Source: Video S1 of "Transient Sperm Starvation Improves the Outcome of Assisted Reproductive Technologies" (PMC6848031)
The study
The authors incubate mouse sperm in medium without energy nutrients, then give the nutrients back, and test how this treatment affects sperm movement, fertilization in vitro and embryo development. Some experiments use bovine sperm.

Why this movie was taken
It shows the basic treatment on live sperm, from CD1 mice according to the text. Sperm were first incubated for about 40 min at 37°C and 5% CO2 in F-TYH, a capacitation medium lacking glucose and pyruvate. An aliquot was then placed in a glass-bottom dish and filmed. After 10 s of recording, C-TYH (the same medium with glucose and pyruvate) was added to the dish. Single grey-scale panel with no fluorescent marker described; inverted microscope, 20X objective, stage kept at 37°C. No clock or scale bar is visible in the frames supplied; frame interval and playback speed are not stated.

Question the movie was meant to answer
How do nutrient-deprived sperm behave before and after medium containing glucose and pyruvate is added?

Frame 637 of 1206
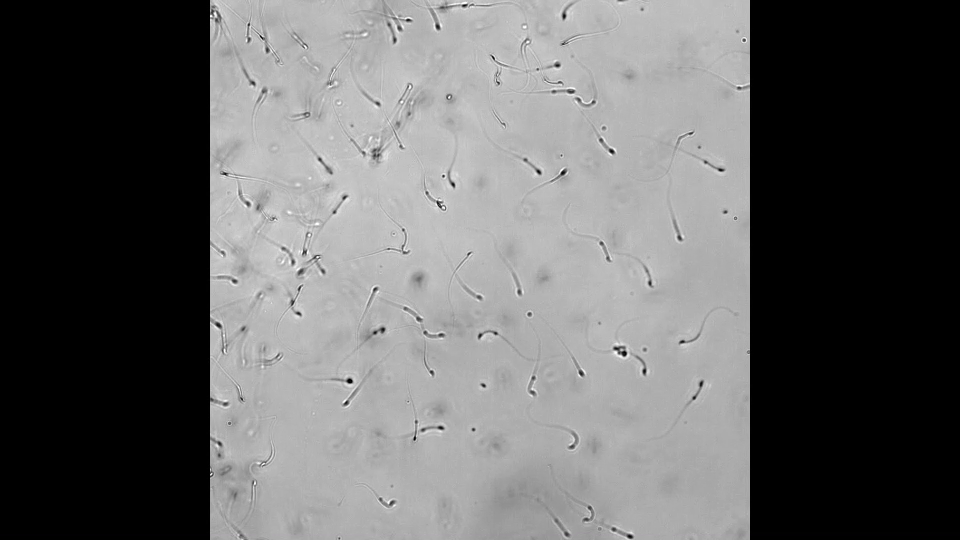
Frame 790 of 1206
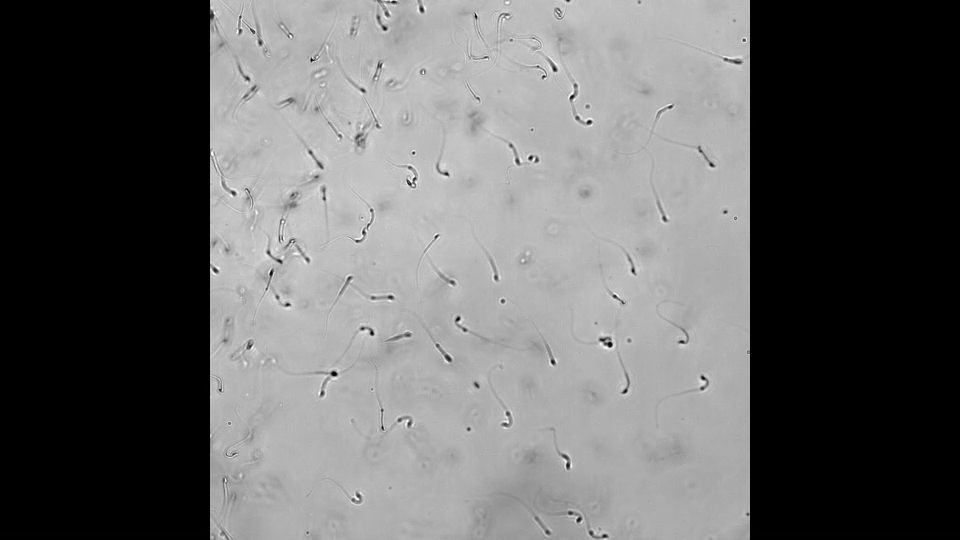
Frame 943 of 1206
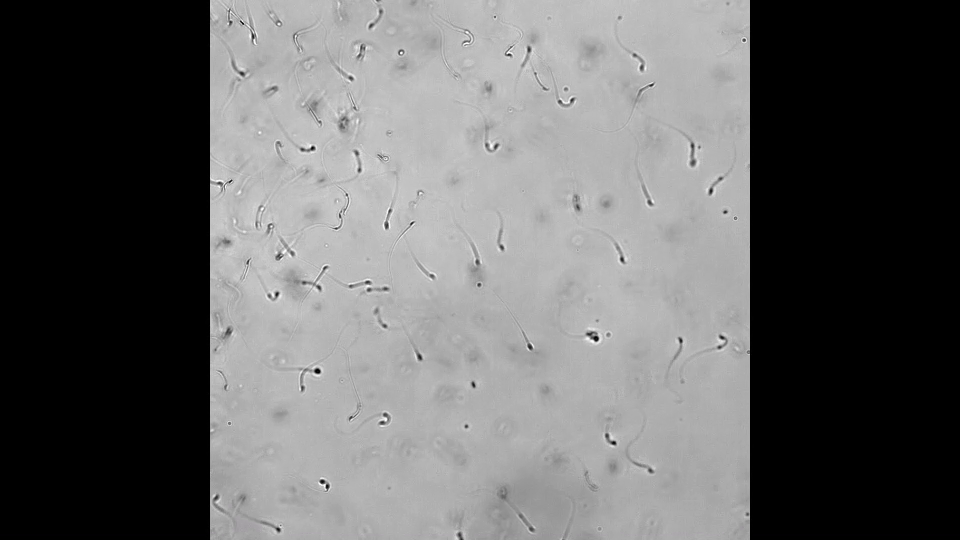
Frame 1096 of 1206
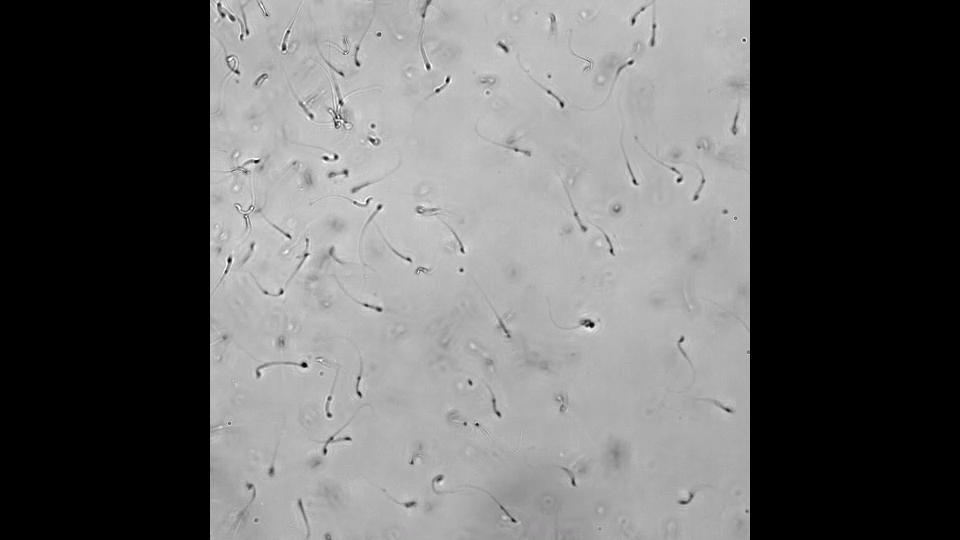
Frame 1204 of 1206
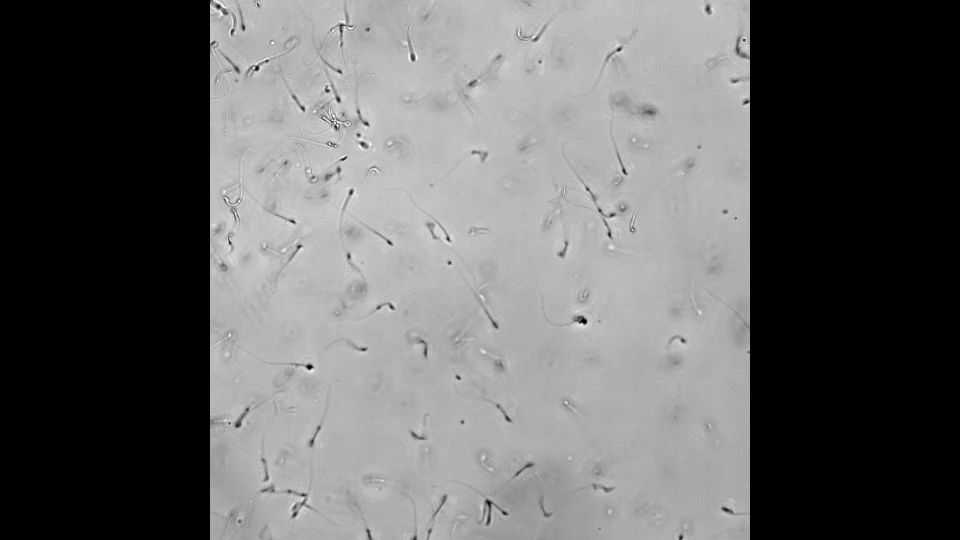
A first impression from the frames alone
One sperm winds slowly into a deep hook over hundreds of frames, then opens. In the sampled close-ups this sperm is gently curved near its head at 654–722. It tightens to a J by about 860 and still holds it at 1066. It is more open at 1096–1100 and cannot be matched securely at 1135, while its partner stays recognisable. Ordinary beating would alternate sides. A bend that builds this slowly suggests (inference) that dynein on one side becomes active before the switching that makes a beat, perhaps because ATP is low or calcium is high. The notes mention held hooks but not a slow ramp followed by release. The samples are about 35 frames apart, so undersampling of a faster beat is possible, although the steady progression argues against it.

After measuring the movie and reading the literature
Refuelled sperm can curl slowly before beating
In one movie of starved mouse sperm given sugar and pyruvate, one sperm slowly wound the part behind its head into a one-sided hook and then suddenly began to beat; two others wound up similarly slowly, and three more hooked in different ways.

What is missing comes first: no mock addition without nutrients, no ATP or calcium readout, no second movie and no clock. None can be supplied here, so the cause of what follows is untested.

The first reader's observation holds. One sperm, identifiable beside its upright partner, bends the segment just behind its head to one side only, from about 37 degrees at frame 484 to about 75 at 700, pauses, then reaches 120-130 by 1000-1075. Between two supplied frames, 1075 and 1078, the bend falls from 122 to 3 degrees, and the cell then beats from side to side and leaves. So the 'opening' is the start of beating. A fast beat caught at unlucky moments is effectively excluded, because the same trace catches the fast changes at release. A rigid hook rolling into view fits poorly, since the straight phase is not foreshortened; but the hooked path is shorter (11-12 against 14-16 pixels), so part of the hook may lie out of plane and the angles are two-dimensional estimates.

How general is it? Among six hooking cells chosen by eye, three wind slowly (A, D, E). Two hook within tens of frames and then tighten slowly (C, F), and one hooks quickly and holds (B). The full sequence, with the sudden start seen directly, is in two of six (A, D). D and F bend the other way first. Some neighbours show no slow hook. These cells were selected, so there is no rate. Before nutrients the cells look unchanged over about 315 frames, though none was traced individually, and the correlation check (0.76 against 0.32) is not specific to bending.

A reasonable inference, about even odds, is that pulling force on one side of the tail returns before side-to-side switching. Starved mouse sperm have less ATP, starvation is said to raise calcium, and in Ciona first and reverse bends are separable. Constraint by attachment to the glass remains a serious rival. Four cells (A, B, D, E) change soon after a focus disturbance at 1015-1051, so a mechanical trigger for release is open.

The source paper says only that motility returns; its motility figure, Figure 1, plots percentages. The nearest opened paper is the Ciona caged-ATP study (PMC10061002), which is far faster and in demembranated cells. What may be new is the slow winding and sudden switch in intact, refuelled mouse sperm. Deciding tests: nutrient-free addition, high-speed imaging with ATP and calcium reporters, and an unselected census.

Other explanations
1. Undersampled ordinary beat: <2% for A; smooth at every third frame for about 590 frames, and the same trace catches the beat at 1078-1084. Not measured as well in other cells.
2. Rolling of a fixed hook into view: about 5% for A (the straight phase is not foreshortened); but some tilt in the hooked phase is likely from the shorter path. C and F do look edge-on late (about 964-1048 and 898-934).
3. Ordinary weak start-up beats constrained by attachment to glass: about 20%; not excluded and may combine with the best explanation.
4. Passive bending by flow, drift or pinning: about 12%; common drift was measured and neighbours stay straight, but local flow was not measured and there is no mock addition.
5. Osmotic or damage-type coiling: about 10%; later activity in A, D and F argues against it for them, not for C.
6. Mechanical trigger of release: A, B, D and E change within about 1054-1084, just after the focus disturbance at 1015-1051, and a swimmer beats beside A's tail at 1075-1078. F is earlier (about 940). Open; it speaks against a purely internal release.
7. Edit or frame-rate change: the disturbance/cut at about 361-376 precedes the ramp; none was detected in the ramp. Real duration unknown (about 20 s only if played in real time at 30 frames/s).

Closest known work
NEAREST OPENED: PMC10061002 (passages). Demembranated Ciona sperm given ATP by UV flash form one initial basal bend, then a reverse bend that depends on calaxin. Same: one bend precedes alternation on restoring energy. Differs: ascidian, demembranated, about 0.1-0.25 s, no long winding. Left as possibly new: the slow ramp (3 of 6 selected cells) and sudden switch to beating (2 of 6) in intact refuelled mouse sperm.
PMC10466171 (opened): same mouse treatment, metabolites and ATP; no waveform passage found.
PMC8633110 (opened): human sperm; starvation raises calcium; no start-up hook in passages returned. It cites PMC8441833 (mouse starvation and calcium), which was NOT opened.
PMC8159377 (opened): steadily beating tethered mouse sperm, mean anti-hook midpiece bend; no start-up.
PMC10063217 (opened): curvature-threshold switching model; framework only.
PMC4354980 (opened): searched terms gave no match.
From memory only, not opened: one-sided arrest of mammalian flagella at high calcium or low ATP (Lindemann and others), which makes a held hook an expected kind of behaviour.

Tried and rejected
Other cells were first taken as the target; A was fixed by its upright partner and the frame sequence. Automatic tracing failed for B and late D and was insecure for E. Patch correlation is only a rough before/after check. My first version grouped all six cells as slow winders; re-reading the strips shows B, C and F hook quickly at first, so that claim is withdrawn. A full census, angle traces in pre-nutrient cells, and bend side relative to the head hook (about 1.2 micrometres per pixel, inferred from optics) were not done. Ten searches were used; classic demembranated mammalian sperm work did not come up.

